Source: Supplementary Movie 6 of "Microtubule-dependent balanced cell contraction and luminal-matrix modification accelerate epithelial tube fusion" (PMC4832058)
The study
The authors film living Drosophila embryos in which tracheal dorsal branches from the left and right sides meet at the dorsal midline. Each branch is led by a fusion cell, which pairs with its partner from the other side. They study how adhesion, cell shape and the cytoskeleton are coordinated in the pair.

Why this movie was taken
It is a perturbation test. One fusion cell (the left one) of dorsal branch 5 was heated with a 1,440 nm infrared laser (60 mW, 1 s, t=0) at about the time of contact. btl-Gal4 drives both markers in tracheal cells: GFP-moe (F-actin, taken to be green) and p120ctn-RFP (adherens junctions, taken to be magenta). Single merged view, with two branch pairs, upper and lower; no label says which was hit. Images every 30 s for 20 min; with 50 frames, some may precede the pulse. No clock or scale bar. Black margins in later frames are probably image realignment.

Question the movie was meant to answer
After one fusion cell of a pair is heated, what happens to the shape of each cell and to the positions of their junctions?

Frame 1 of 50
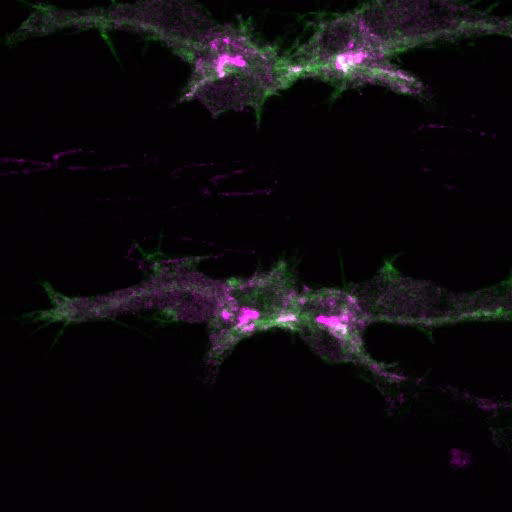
The tips of two pairs of tracheal dorsal branches have met at the dorsal midline and are starting to join into continuous tubes. In each branch, the leading fusion cell is attached to the stalk cells behind it by an older adherens junction near the end of the existing lumen. When fusion cells touch through filopodia, they normally build a new E-cadherin junction at the contact. From other work, an actin- and microtubule-containing track then links new and old junctions, the cells shorten, and membrane fusion opens a lumen through both.

Both pairs have passed first contact. p120ctn forms two large clusters, probably the older fusion–stalk junctions, with a smaller deposit between them that is probably the new contact. It is tiny in the upper pair, whose cells meet across a narrow, filopodia-rich bridge, and more substantial in the lower pair, whose cells abut more broadly. F-actin, reported by GFP-moe, runs between the junctions in both, consistent with a track forming. The old junctions remain well apart, so little compaction has happened.

Heating one cell asks whether each partner shortens by itself or depends on force from the other. Neither pair shows obvious damage, so I can't yet tell which is the target, or whether the pulse has happened.

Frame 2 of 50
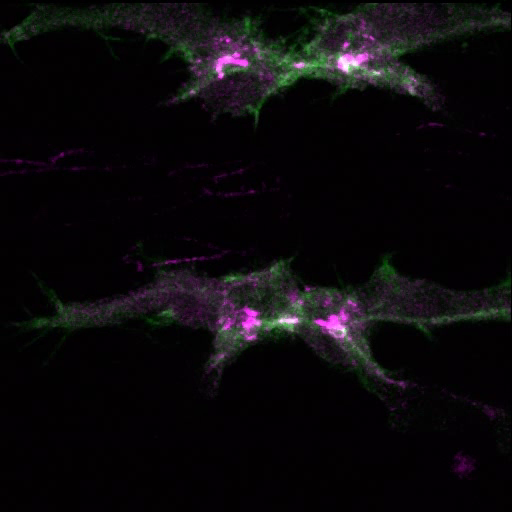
The fusion cells keep their adhesions and shape over this interval, while the actin at their edges keeps turning over. In both pairs, the two older p120ctn clusters and the deposit between them keep nearly the same spacing, so neither pair has visibly compacted. A change this small over probably about 30 s is also too little to judge a slow shortening.

Filopodia do change: a long one beneath the upper left branch has shortened, and others have changed direction, as expected from rapid actin assembly and disassembly. The downward-pointing processes flanking the upper pair reach slightly farther; they may be terminal-cell extensions, although a shift in focus could contribute.

In the lower right cell, p120ctn and F-actin outline a small loop at the older junction, possibly the junctional ring around the lumen tip. No cell blebs, collapses or loses its F-actin, so heat damage is still not evident and the target remains unclear.

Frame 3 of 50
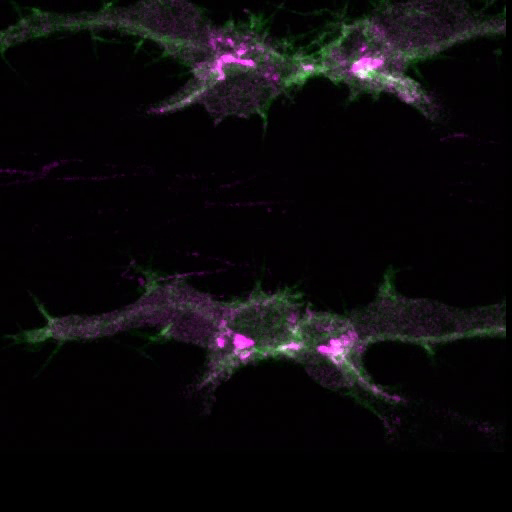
The dorsal tracheal field as a whole is stretched over this interval, and the fusion pairs widen with it while staying attached. The upper pair widens most: its older junctions move about 11% apart, and both of its cells lengthen. The lower pair gains less, mainly in its left cell, between the older p120ctn cluster and the new contact, while the right cell's spacing barely changes. The two pairs also move about 8% farther from each other, and the view needs a large realignment. A shared widening like this points to movement of the embryo or surrounding tissue rather than to relaxation of any one fusion cell. It could mark the heat pulse or an ordinary twitch; nothing in the frame says which.

In the lower left cell, scattered p120ctn patches now look like a denser cluster with smaller satellites, perhaps junctional material coalescing. F-actin still links this cluster to the new contact. Fine filopodia are more evident along its upper edge and between the upper cells, consistent with active actin assembly.

The lower right p120ctn loop is less distinct, weakening the lumen-ring reading. No cell shows clear heat damage, so the target remains uncertain.

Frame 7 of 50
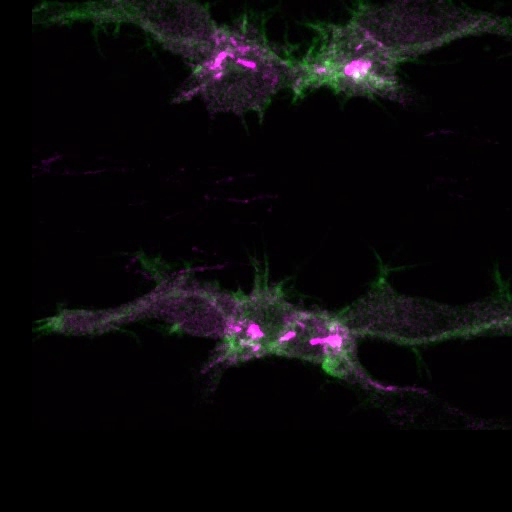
Both pairs have begun to compact, but in each only one partner is doing the shortening. In the lower pair, the left cell draws its older p120ctn cluster toward the new contact, mostly early in the interval, while the right cell's junction spacing holds. The left cell's earlier widening was therefore brief.

In the upper pair, the right cell keeps its length until about frame 4, then shortens: the new contact and its older junction converge by more than a third. The upper left cell instead lengthens by about a quarter. It was already lengthening before its partner shortened, so the partner's pull cannot be the whole cause; a cell that is not holding its own length fits better.

The upper left cell also loses F-actin from its cortex. The actin rim along its free lower margin fades from about frame 4, and F-actin around its older junction falls as well, while filopodia still stand on that margin. The upper right cell and the lower pair keep strong cortical F-actin. A shift in focus may contribute, but weak cortex and failure to shorten together make the upper left cell a candidate for the heated one. Uneven normal contraction is also possible.

F-actin thickens around the upper contact, probably as the cells build a broader interface. The lower right cell also gathers F-actin in a rounded patch beneath its older junction late in the interval, perhaps a local cortical bulge. No cell collapses.

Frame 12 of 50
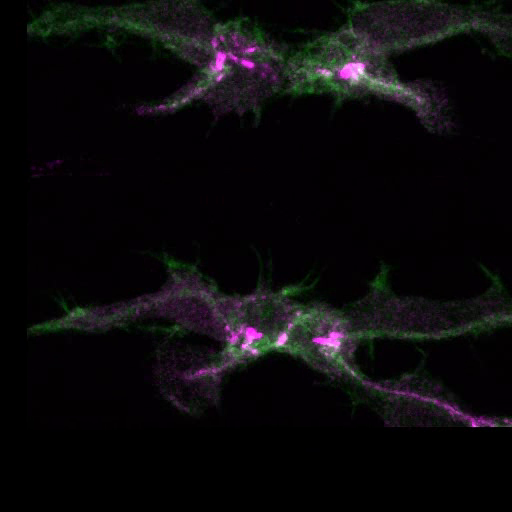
The fusion cells are extending their new adhesion across a broader interface. In the lower pair, the new p120ctn deposit turns more upright and, by about frame 10, gains a thin extension along the cell border, consistent with cadherin contacts spreading along abutting membranes. The deposit shifts toward the left cell while the older junctions stay about equally far apart, so the pair redistributes length without compacting overall. The lower right cell's F-actin patch fades by frame 10, so that bulge was transient.

In the upper pair, the right cell keeps shortening as its older junction nears the contact; the left cell stays long.

Between frames 11 and 12, deeper p120ctn-lined processes, probably terminal branches, appear abruptly while superficial streaks fade, which indicates refocusing rather than growth. With about 40 post-pulse frames expected, the pulse may fall near here. The upper asymmetry began earlier, weakening my suggestion that it reveals heating. No cell shows clear damage.

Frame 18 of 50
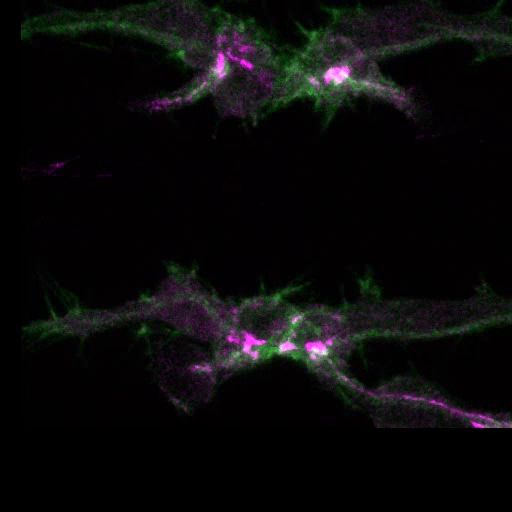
The fusion pairs are now compacting overall, and in the lower pair the shortening has switched sides. Its right cell holds its length until about frame 14, then steadily draws its older p120ctn cluster toward the new contact, losing roughly a third of that spacing. The left cell stops shortening and lengthens slightly, mostly around frame 15, then holds. The right cell is therefore probably pulling the shared junction against a partner that yields, as expected if the lower left cell was heated. However, partners may also normally alternate, so this is only a candidate response.

In the lower pair, p120ctn also builds a second spot at the far end of the cell border, joined to the main deposit by F-actin, consistent with the contact maturing into a wider junction.

The upper pair also closes from about frame 15: its right cell shortens a little more, and the long left cell now shortens too. This weakens my earlier idea that the upper left cell cannot compact. Yet that cell's free lower margin loses nearly all its short filopodia by frame 18 and has no bright actin rim, while its partner sends long, F-actin-rich filopodia along and below it. Protrusive actin is therefore failing in the left cell's cortex but not in the right cell's. No cell collapses or detaches.

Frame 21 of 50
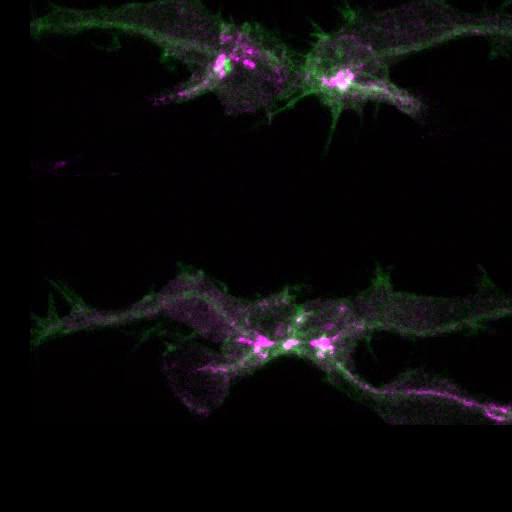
The two fusion pairs now diverge: the lower pair keeps compacting, while the upper pair is pulled unevenly. In the lower pair, the left cell resumes shortening, bringing its older p120ctn cluster roughly a quarter closer to the new contact, mostly after frame 19. The right cell stops shortening and lengthens slightly. Since both partners can shorten in turn, my suggestion that the lower left cell was heated and yields passively is weakened. F-actin still joins the three junctions.

In the upper pair, the right cell shortens until its new-contact p120ctn nearly merges with its older junction. The left cell lengthens instead, reversing its recent shortening, and F-actin thins in the bridge as strands cross it. The left cell is probably being stretched by its partner, which again makes it the stronger heating candidate. Its p120ctn streaks break into puncta, which could reflect stress. Beside its older junction, F-actin brightens by about 40% between frames 19 and 21, so the left cell can still gather actin at that end even though its free margin is nearly bare. Adhesion holds.

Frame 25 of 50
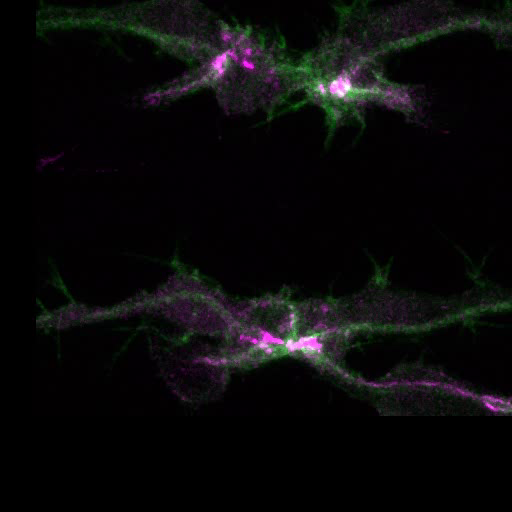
The lower pair's right fusion cell resumes strong shortening and is now nearly fully compacted, while the upper pair stays lopsided. In the lower right cell, the older p120ctn cluster closes on the new contact, mostly by frames 23–24, until the two signals run together. The left cell's spacing narrows only slightly, though its older junction stretches a tip toward the contact. This looks like alternating pulls on a shared, F-actin-linked chain of junctions. Joined p120ctn signals don't show that the lumens have connected. Above the main deposit, p120ctn puncta line up along a straighter border, so the partners remain broadly adherent.

In the upper pair, the right cell stays compact, with a small p120ctn spot beside its rounded junction; the left cell neither recovers length balance nor stretches much further. F-actin refills the bridge, so the thinning I noted was temporary. The left cell's F-actin spot fades by frame 24. The lower pair's two-sided compaction makes the upper left cell the likelier heated one, though not proven.

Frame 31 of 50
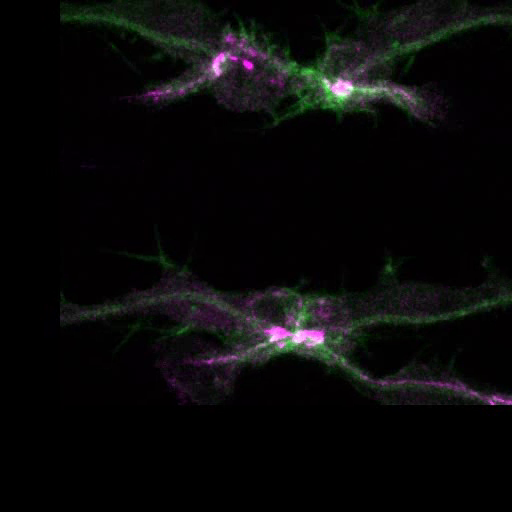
The lower pair completes most of its compaction while the upper pair remains stuck in a lopsided state. In the lower left cell, the older p120ctn cluster gathers its trailing satellites into a compact mass and moves gradually up to the new contact, nearly touching it by frames 30–31. The right cell's junctions stay joined, so its earlier shortening is held. F-actin persists along the cell border above, but the p120ctn line there becomes less continuous, perhaps because adhesion is concentrating at the track or the focus has shifted.

In the upper pair, the small p120ctn spot draws out into a short arm that joins the right cell's rounded junction from about frame 29, so that cell is essentially compacted although the two signals have not fully merged. The left cell keeps its length and scattered junctional puncta, and its free margin is now smooth, rounded and almost without filopodia. F-actin at the left cell's older junction brightens again around frame 28, so actin there comes and goes rather than building into a track toward the contact. F-actin becomes denser beside the right junction, and long filopodia below it shorten by frame 31. The left cell remains attached but doesn't catch up, strengthening the case that it was heated and that its partner can shorten without its help. The pulse itself remains unseen.

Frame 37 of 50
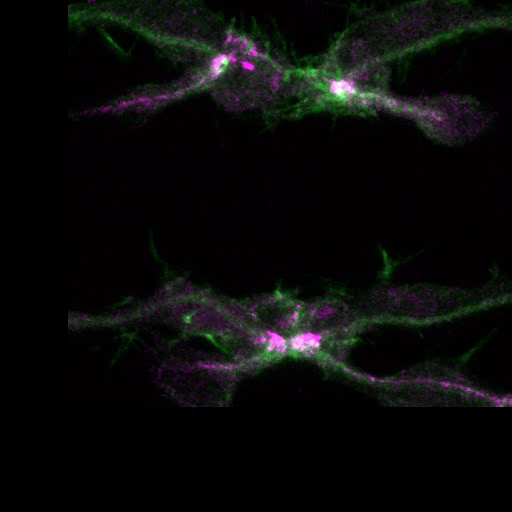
Both pairs reach a plateau, and the difference between them holds. In the lower pair, the older left p120ctn cluster stays beside the merged junctional mass. That mass rounds up slightly as its two parts become harder to tell apart, probably through continued merging of the right cell's old and new junctions. The left cluster turns more ragged and a narrow gap shows between the masses by frames 35–37, but their centres hardly separate, so this isn't clear relaxation. Nothing here shows that the lumens have connected.

In the upper pair, the left cell stays long while its partner stays compact, so waiting does not restore balance. The short p120ctn arm beside the right junction is absorbed by about frame 35, completing that cell's merger of old and new junctions. At the left cell's older junction, the p120ctn patch keeps its size while F-actin inside its curve brightens and spreads from about frame 33, perhaps cortex remodelling around the lumen end. Beneath the bridge, the discrete filopodia give way to a denser F-actin mesh by frame 37. Active actin at its old junction and lasting adhesion suggest that, if this cell was heated, it lost effective shortening rather than viability.

The rounded end of the upper right terminal process appears abruptly around frame 35, probably through refocusing.

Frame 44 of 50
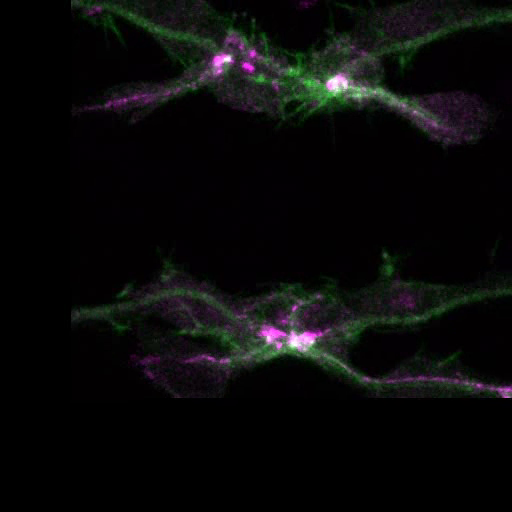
The pairs keep their different outcomes: the lower pair holds its compacted state, while the upper left cell still has not shortened much. In the upper pair, the older junctions stay nearly as far apart until about frame 42, then draw together by only about 5%, too little to call recovery.

The bridge's F-actin does reorganise. The mesh beneath it opens into bundles fanning out from the right cell's junction, and from frame 43 a strand reaches past the faint p120ctn spot toward the left cell's puncta. It could be a late attempt to build a track in the left cell, or a partner protrusion lying over it; the merged view can't separate these. The right junction stays a compact, rounded mass in which p120ctn and F-actin overlap, as expected where old and new junctions have come together; no lumen opening can be seen in it.

In the lower pair, the two junctional masses keep their spacing, arguing against relaxation. A p120ctn line rises again from them along the cell border, so the earlier discontinuity was probably focus or brief remodelling rather than lasting loss of adhesion.

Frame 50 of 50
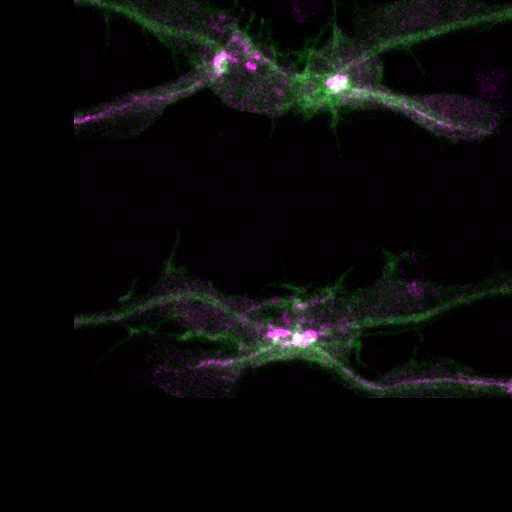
The fusion pairs end with opposite outcomes: the lower pair is tightly compacted on both sides, while the upper left cell remains long. In the lower pair, the overall span of p120ctn tightens a little more, by about 14% from frame 46 onward, leaving left and right clusters flanking a central F-actin-rich deposit. Because the right side again resolves into two parts, its old and new junctions were probably closely apposed rather than fully merged, as I suggested earlier. Lumen connection remains unproven.

In the upper pair, the older junctions keep their spacing. The F-actin strand reaching toward the left cell's puncta disappears by about frame 47, so it did not become a lasting track. F-actin instead concentrates in a dense, protrusive mesh beside the right junction, while the left cell's smooth-edged body contains little apart from a patch at its older junction. If the left cell was heated, its partner probably compacted on its own but could not shorten it; without a pulse marker, that assignment remains an inference.

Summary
Paired fusion cells build a new adherens junction where they meet. In other work, a cytoskeletal track forms across the pair and matures into a lumen joining the two tubes (shown for dorsal-trunk fusion cells, PMC5028017). Times here assume 30 s per frame from frame 1; the pulse itself is not visible.

At 0 min both pairs have p120ctn at two older junctions and a smaller new contact. Between 0.5 and 1.5 min the whole field stretches, the pairs move apart and both widen, so this is probably tissue movement. In the lower pair, both cells then shorten, partly in turn: the left first (by 3 min), the right from about 6.5 min, the left again after 9 min, and the right strongly by 12 min. By 15 min the older junctions are roughly 40% of their starting distance apart, and they stay close to 24.5 min. In the upper pair, the left cell lengthens from the start, by about 40% at 3 min; the right cell shortens from about 2 min and its junctions nearly merge by 10 min. The upper left cell also loses its cortical actin rim (from about 1.5 min) and its free-edge filopodia (by about 8.5 min), and ends smooth and rounded. The upper span ends only about 8% shorter. Both pairs remain attached, and lumen connection is not shown.

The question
This movie answers partly. If the upper left cell was heated, as its outcome suggests, it failed to compact, became longer and lost cortical F-actin and filopodia, while its partner compacted. The new junction therefore moved toward the partner's older junction instead of staying midway, and the older junctions barely approached each other. Frames 1, 7, 21, 31 and 50 show this, and the lower pair serves as an apparent internal control. In the one unheated control pair of Supplementary Movie 13, both cells shorten almost equally and the contact stays near the middle. This suggests that each cell shortens using its own machinery and pulls on the shared contact. The target and pulse time are unmarked, however. The left cell's lengthening and actin loss begin within the first few frames, so either the pulse came very early or the asymmetry preceded it; an abrupt refocusing at 5–5.5 min is another possible pulse time. One pair cannot exclude natural variation.

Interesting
1. The lower partners shorten partly in turn (frames 7–25) and take about 15 min. The control pair in Supplementary Movie 13 shortens nearly symmetrically within about 4 min, whereas its microtubule-severed (Spastin) pair shortens first mainly on one side, then on the other. Tension across the shared junction could alternate, each cell could contract in pulses, or nearby heating or imaging could have disturbed the lower pair mildly. Confidence is moderate for the pattern and low for the cause, with single pairs and different markers. Tracking junctions in 3D in many unheated pairs, with myosin and microtubule reporters, would test this.

2. The upper left cell keeps an F-actin patch at its old junction that fades and returns (frames 20–50), although its free margin is bare, while a dense, protrusive mesh sits beside the compacted right junction (frames 31–50). Heating may disable cortical actin but spare junctional actin, and the partner may keep searching when no stable track forms. The patterns are clear, but the mesh's cell of origin is not. Labelling the two cells differently and heating a non-tracheal neighbour would help.

3. p120ctn forms lines along processes that are probably terminal branches (frames 21, 31 and 50). Terminal tubes are known to be seamless, so p120ctn could associate with the luminal membrane, or overexpression could mislocalise it. Confidence is low, since focus changed. Imaging endogenous p120ctn with E-cadherin and a lumen marker would decide.

